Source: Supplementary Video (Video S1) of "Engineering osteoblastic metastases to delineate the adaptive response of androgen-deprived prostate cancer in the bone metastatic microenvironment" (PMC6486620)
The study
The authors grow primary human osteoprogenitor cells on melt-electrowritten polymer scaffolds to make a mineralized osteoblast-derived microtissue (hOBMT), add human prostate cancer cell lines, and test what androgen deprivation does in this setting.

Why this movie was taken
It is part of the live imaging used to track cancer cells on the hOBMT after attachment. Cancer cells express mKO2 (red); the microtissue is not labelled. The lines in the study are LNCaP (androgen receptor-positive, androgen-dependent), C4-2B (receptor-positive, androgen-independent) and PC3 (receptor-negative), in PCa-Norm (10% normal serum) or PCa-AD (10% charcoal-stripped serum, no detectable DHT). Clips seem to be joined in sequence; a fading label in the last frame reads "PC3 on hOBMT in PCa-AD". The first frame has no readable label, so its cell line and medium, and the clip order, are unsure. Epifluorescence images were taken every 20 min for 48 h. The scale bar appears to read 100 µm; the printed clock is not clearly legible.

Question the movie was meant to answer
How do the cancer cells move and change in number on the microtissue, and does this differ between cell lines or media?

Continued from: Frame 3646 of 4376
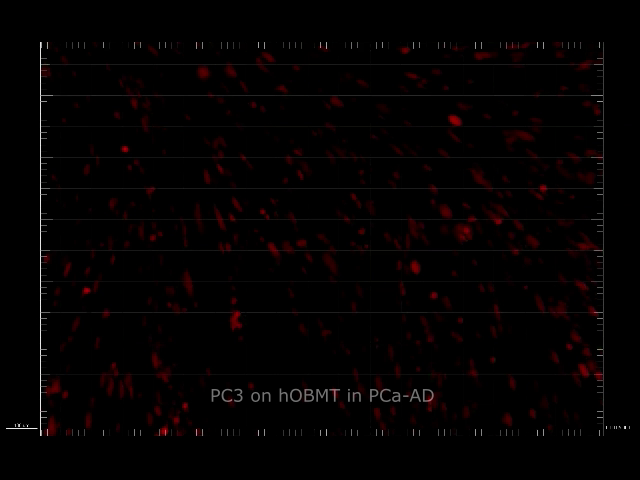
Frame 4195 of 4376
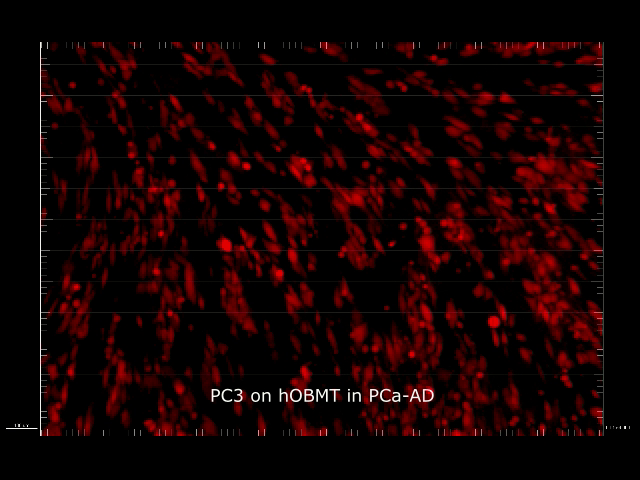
The PC3 cells fill the tissue without added androgen, much as they did in normal serum, which supports growth independent of androgen receptor signalling. Separate bodies increase steadily well after the fade-in, by half or more, and the sparse lower-centre region becomes populated. Division is visible: right of centre, a cell becomes a bright sphere, resolves into two bodies about an hour later, and the pair begins to re-spread along the local slant. Proliferation is probably driven by PI3K-AKT and by growth factors from the remaining serum and bone cells. However, mKO2 also keeps brightening, so reporter build-up or focus may reveal cells that were already there, and migration adds others; the two media cannot be ranked by eye.

Newcomers keep the fanned pattern of slants, so local collagen or bone-cell guidance persists as density rises. Toward the end, cells at the right pack into a thick oblique band, and several streams lower down grow denser while dark gaps remain between them. Crowding along shared tracks would do this, as could tissue contraction.

A bright round cell appears late at lower right. Mitotic rounding or weak adhesion would explain it, but no daughters of this cell are visible.

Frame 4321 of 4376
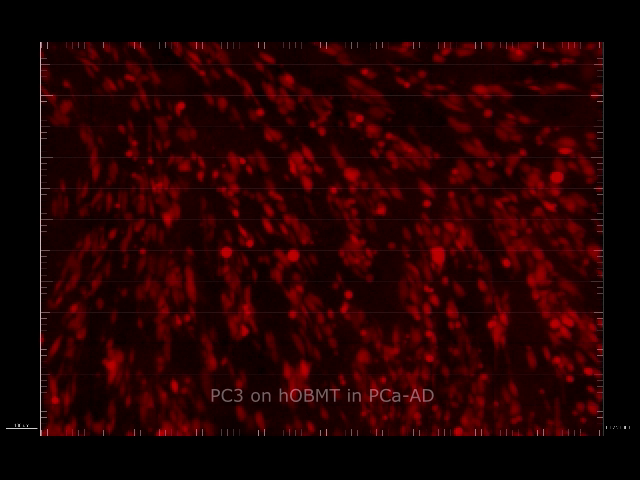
The androgen-deprived PC3 cells probably keep dividing in the crowded tissue. The bright lower-right cell left unresolved in the last note becomes lumpy, then gives way to two bodies side by side, which lengthen into a tapering group along the local slant. If the clip spans 48 h, this takes about three hours, which fits mitosis followed by re-adhesion, though a passing neighbour could supply the second body. In the stream to its left, another bright round cell appears briefly and is soon replaced by a curved cluster of small bodies; division or fragmentation of a dying cell would both explain that.

Not all rounding means division: the bright cell left of centre stays compact for several hours without daughters, better suiting weak adhesion or mitotic delay.

The streams and the gaps between them persist, while the thick right-hand band breaks into more distinct, rounder bodies, so packing is reversible and guidance outlasts it. The late dimming and haze come with the fade-out, not from cell loss.

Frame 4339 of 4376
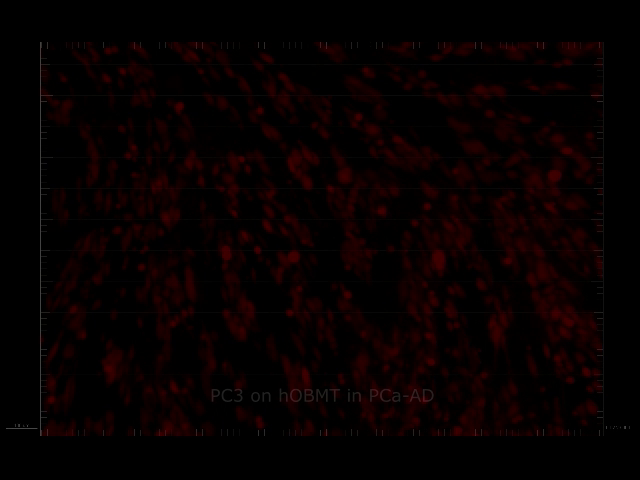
The androgen-deprived PC3 cells end the movie attached, dense and still changing shape, with the streams and the gaps between them preserved. If the clip spans 48 h, this stretch is only about an hour, enough for adhesion and contraction to shift but too short to judge growth. One of the long-rounded bright cells left of centre stretches into an oval along the steep local axis. That favours re-spreading on the tissue, probably through renewed integrin grip, though early division could look similar and no daughters appear. The large bright cell right of centre loses its blunt, tailed outline and becomes a smoother oval along the same axis. In the lower centre, a bright clump loosens into slimmer bodies lying side by side, which could be neighbours separating or recent daughters.

Local guidance and reversible shape change thus continue without added androgen. The strong darkening is fade-out, not death or mKO2 loss.

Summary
Human prostate cancer cells grip a living, mineralizing bone-like tissue and move along it, probably by integrin adhesion to collagen or bone cells and actomyosin contraction. The movie joins six separate cultures, so differences between clips are not one population's response to treatment. LNCaP in normal serum (frames 1-703) spread into a curved file that later broke up; deprived LNCaP (748-1423) also unpacked, aligned and regrouped. C4-2B polarised and kept remodelling in normal serum (1477-2152) and without added androgen (2197-2890), where compact cells formed oblique spindles. PC3, lacking androgen receptor signalling, started sparse and filled the tissue in both normal (2917-3619) and depleted medium (3646-4339), with dividing cells visible in each. Local direction outlasted individual contacts in every clip, while cells extended, retracted and rounded reversibly. Each clip holds about 146 time points, or 48 h at 20 min, so these shape changes take hours. Dimming at clip ends is fade-out.

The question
The movie answers this partly. Motility is clear: cells of every line spread, shorten and regroup along local tracks in both media, so added androgen is not required. Division is also visible or probable in all six cultures, as single cells round up and become two: LNCaP (550, probable; 1297, probable), C4-2B (2026, 2152, 2746, 2872) and PC3 (3466, 4195). Net number separates the lines more than the media. Approximate counts of separate bodies stay flat in LNCaP in normal serum and level or slightly lower without androgen, rise by about a fifth in C4-2B in both media, and rise about one and a half to two times in PC3 in both. This order fits other work, where C4-2B and PC3 grow well in mouse bone and LNCaP poorly (PMC3618119). Starting density, focus, reporter brightening, clumping and immigration confound it, and each condition is one field. The movie does not show that deprivation slows any line; that needs tracking, replicate cultures and a nuclear marker.

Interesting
First, neighbouring cells share an axis that differs between regions and survives cell rearrangement. Where an axis is clear, it turns by a median of only about 4 to 12 degrees from the first to the last hours of a clip, even as PC3 fills the field. The tissue probably stores a directional cue; I am fairly confident of guidance, not of its source. The broad faint bands behind deprived LNCaP look like scaffold fibres, and many cells run oblique to them, which points to finer collagen or bone cells. Collagen imaging, labelled bone cells and integrin blockade would test this.

Second, rounding has two meanings. Brief rounding of an hour or two can end in two daughters (2152, 3466, 4195), whereas some bright cells stay round for many hours or cycle between round and spindle without daughters (2746, 3466-3619, 4321-4339). The second kind could be switching between weakly attached and spreading states, or mitotic delay. Confidence is moderate; a histone reporter plus ROCK inhibition would separate them.

Third, dark gaps persist between filling PC3 streams in both media (3601, 4339). Poorly adhesive matrix, tissue contraction or depth could explain them; confidence is low. Three-dimensional imaging with collagen and mineral stains, and blocking bone-cell contractility before seeding, would help.

